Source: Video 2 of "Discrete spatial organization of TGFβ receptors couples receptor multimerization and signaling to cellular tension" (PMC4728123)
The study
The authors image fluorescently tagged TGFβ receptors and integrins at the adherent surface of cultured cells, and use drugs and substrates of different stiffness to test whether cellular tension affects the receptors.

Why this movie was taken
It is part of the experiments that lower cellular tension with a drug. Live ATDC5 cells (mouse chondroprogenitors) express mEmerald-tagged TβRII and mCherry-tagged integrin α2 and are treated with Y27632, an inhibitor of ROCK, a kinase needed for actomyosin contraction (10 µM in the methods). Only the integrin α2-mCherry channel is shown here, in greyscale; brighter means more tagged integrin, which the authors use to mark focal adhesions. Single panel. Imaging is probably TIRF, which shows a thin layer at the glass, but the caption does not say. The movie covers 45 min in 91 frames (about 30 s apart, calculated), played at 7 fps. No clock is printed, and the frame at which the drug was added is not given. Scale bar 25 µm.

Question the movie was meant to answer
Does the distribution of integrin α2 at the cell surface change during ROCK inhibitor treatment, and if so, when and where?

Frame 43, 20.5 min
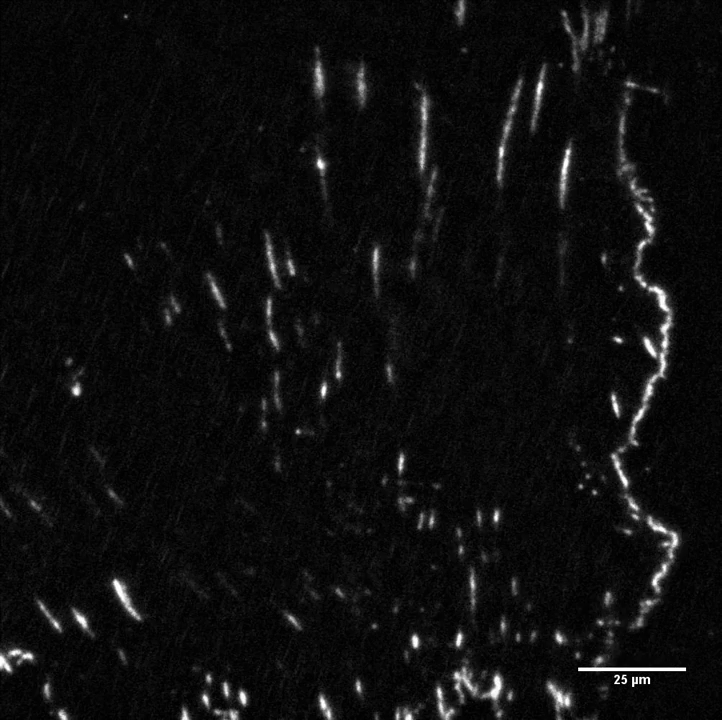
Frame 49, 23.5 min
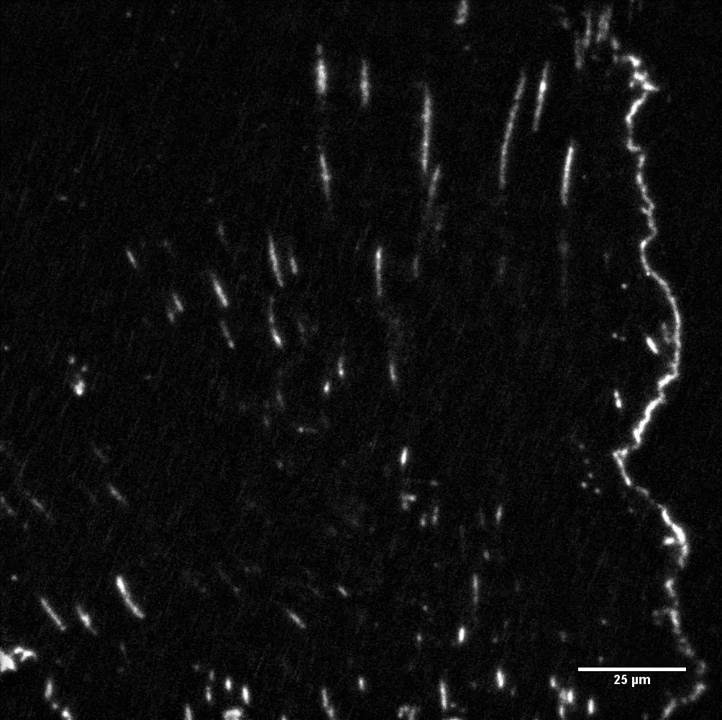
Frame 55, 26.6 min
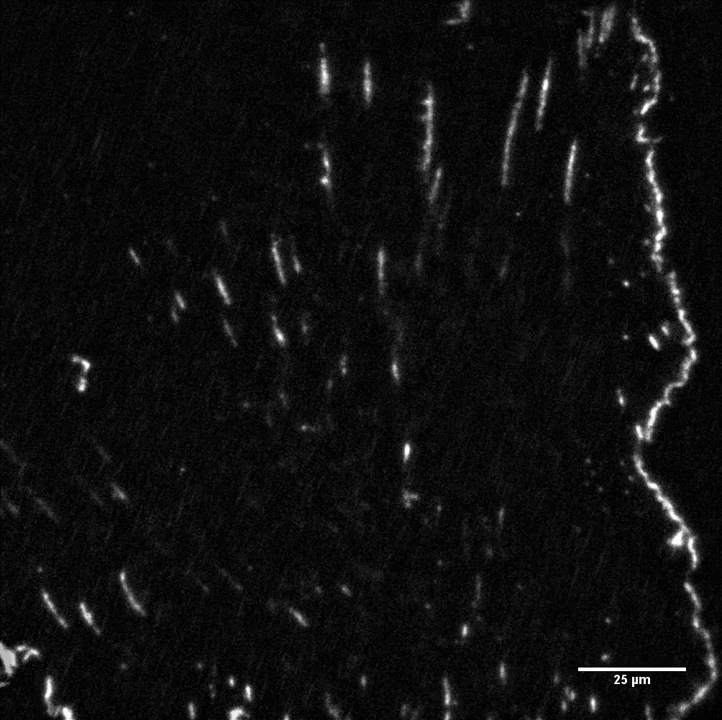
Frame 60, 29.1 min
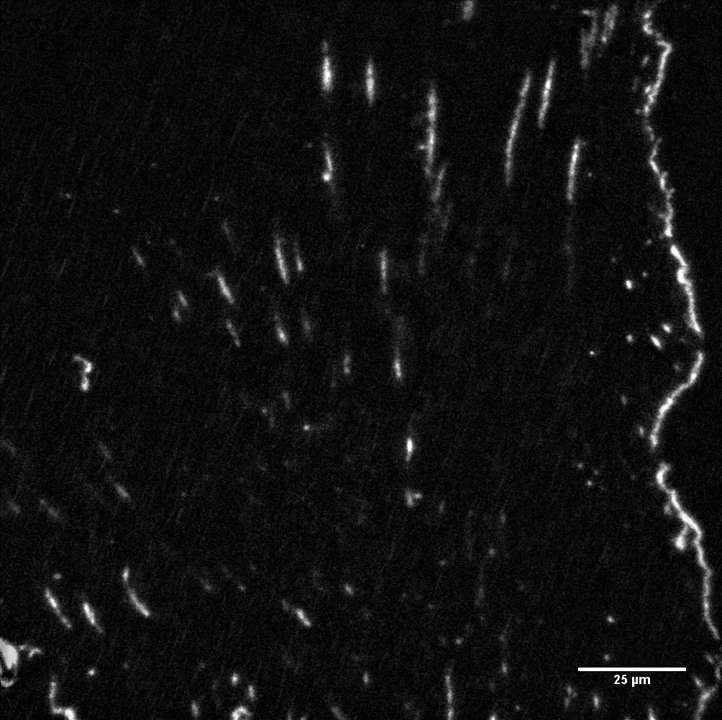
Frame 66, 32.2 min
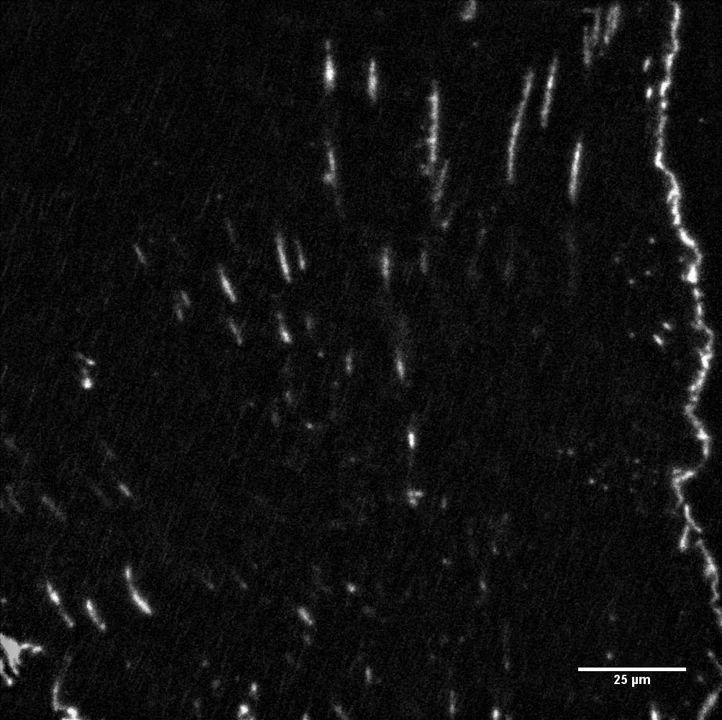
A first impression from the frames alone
Large adhesions bend into arcs and brighten instead of simply dissolving. Seen: at 0 min these integrin α2 streaks are straight and share one oblique axis. One is curved by about 23.5 min. By 45 min two are clear arcs whose upper ends point in a new direction, and one is at least as bright as before, while most other old adhesions have dimmed. Known: mature adhesions usually lengthen along the pulling fibre and stay straight. Inference: one end may be growing along a new force axis while the other end keeps the old one, so the arc could record a rotating stress fibre in a cell that keeps some tension. A slack, buckled bundle or sliding over the substrate would look similar.

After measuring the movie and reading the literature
Two old adhesions extend and turn into arcs
In a cell treated with a drug that blocks contraction, 2 of 23 tracked anchor points kept their outer end fixed to the glass while the other end extended along a turning path, so two straight streaks became arcs while most others faded.

What cannot be tested comes first. There is one recording, no untreated movie, no drug-addition time, and neither actin nor force was imaged. The cause of what follows, and whether the drug is needed for it, are open.

Focal adhesions usually lie straight along the fibre that pulls on them and dissolve when contraction is blocked. Here most old integrin α2 adhesions do fade. Of 23 segmented in the lower cell, three neighbours instead extended their upper end by 5.5 µm or more, and two of those became arcs; of 31 upper-cell objects none extended like this.

After removing about 40 px of field drift, the lower ends of both arcs stay within about 1-3 px, while the upper ends advance 7-8 µm. The upper end turns from about -27° to +16° in one and +23° in the other; the lower ends keep their angle. Length rises 1.9-fold and 1.7-fold. The third lengthened nearly straight, then broke up. The arcs are present in the TβRII tag too.

This favours the first reader's growth idea over simple bending: rows above a fixed base fill in sequence. Several measurements qualify it. The middle arc also shifts sideways by more than 1 µm. The right arc empties behind an advancing patch and ends as two pieces, as treadmilling would give, and it turned, turned back and turned again. 'Brighten' holds for one adhesion late on; before that, display rescaling spoils the comparison.

Does a turning axis lead the integrin? In the right arc TβRII is turned further than α2 in 13-14 of 14 frames at every threshold, by 3-14 min; in the middle arc this depends on threshold and fails. So the lead is 1 of 2. Texture below the group also turns, but weakly, and a few dim, non-growing streaks elsewhere end nearer vertical, so a strictly local turn is not secure. A stress fibre under tension remains inference.

The paper does not mention it; its legend says adhesions disassemble within 15 min, and Figure 6 appears to crop the upper cell. The nearest paper opened shows elongation along an actin template at an unchanged rate under partial ROCK inhibition; anchored outer ends with inner growth are also known from models. What remains is the turn within single adhesions, in two arcs: a new case of a known kind. Actin imaging, untreated cells and photobleached stripes would decide it.

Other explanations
1. Bodily bending of a slack bundle, about 12% as main cause. For: sideways shift in A2. Against: near-doubled length with fixed lower end.

2. Sliding or treadmilling of part of the plaque, about 13% as main cause, likely a component in A3. For: A3's patch moves from about row 570 to 552 while rows 576-590 fall from about 235 to about 30. Against as the whole: the lower plaque stays.

3. Two overlapping straight adhesions, or adhesions of the near-vertical upper cell (median -1 to 6°), about 5%. For: A3 ends as two pieces. Against: the upper end advances progressively from the old streak and both tags show the arc.

4. Drift, focus or display: excluded for the shape; it spoils the long-term brightness comparison.

5. Same behaviour without drug: untestable here. It would remove the drug from the story, not the arcs.

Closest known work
PMC3726642 (opened), nearest: U2OS adhesions elongate along an actin bundle template, rate peak near 0.15 µm/min, unchanged at 2-5 µM Y-27632. Same: elongation under ROCK inhibition at a similar mean rate (0.17 here). Differs: at 10 µM it reports only small adhesions near the edge after 1 h; here, at 10 µM per the methods, 3 of 23 old ones lengthen within 45 min. What is left as new: the turn within one adhesion, in 2 arcs.

PMC5795008 (opened): ROCK inhibition dissolves most adhesions, some persist. Same heterogeneity; no turning growth in the passages read.

PMC12642665 (opened, a check, preprint model): distal end anchored, proximal growth; sliding as treadmilling. No direction change in the passages read.

PMC2923603 (opened): theory of growth and treadmilling aligned with force.

PMC11217342 (opened): centripetal sliding with disassembly. Differs: here the lower plaque stays.

PMC4714978, PMC3810461: abstracts only.

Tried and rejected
Drift as cause: rejected. Absolute brightening since 0 min: not accepted. My first-draft claim that TβRII leads by 10-15 min: narrowed to 3-14 min, 1 of 2 arcs, threshold-dependent. 'New plaque is TβRII-poor': dropped as a general claim; A3's original plaque was also α2-rich relative to TβRII (242 against 150 at frame 3), A2's new part carries TβRII (123 against 223), and the channels are scaled separately. A strictly local turn: not secure. TβRII texture below the group turns from -52° to about -5° by frame 51 while other windows stay near -40°, but its coherence falls to 0.35 and later 0.11. Three other surviving lower-cell streaks also end nearer vertical at the upper end (-34° to -6°, -36° to 3°, -44° to 0°) without growing; they are dim, and short traces are unreliable in angle. Tracer control: two clean upper-cell streaks show 0-7° end difference; two others 5-17°; two touching neighbours gave 7-37° or failed. Population sag was confused by edge objects.

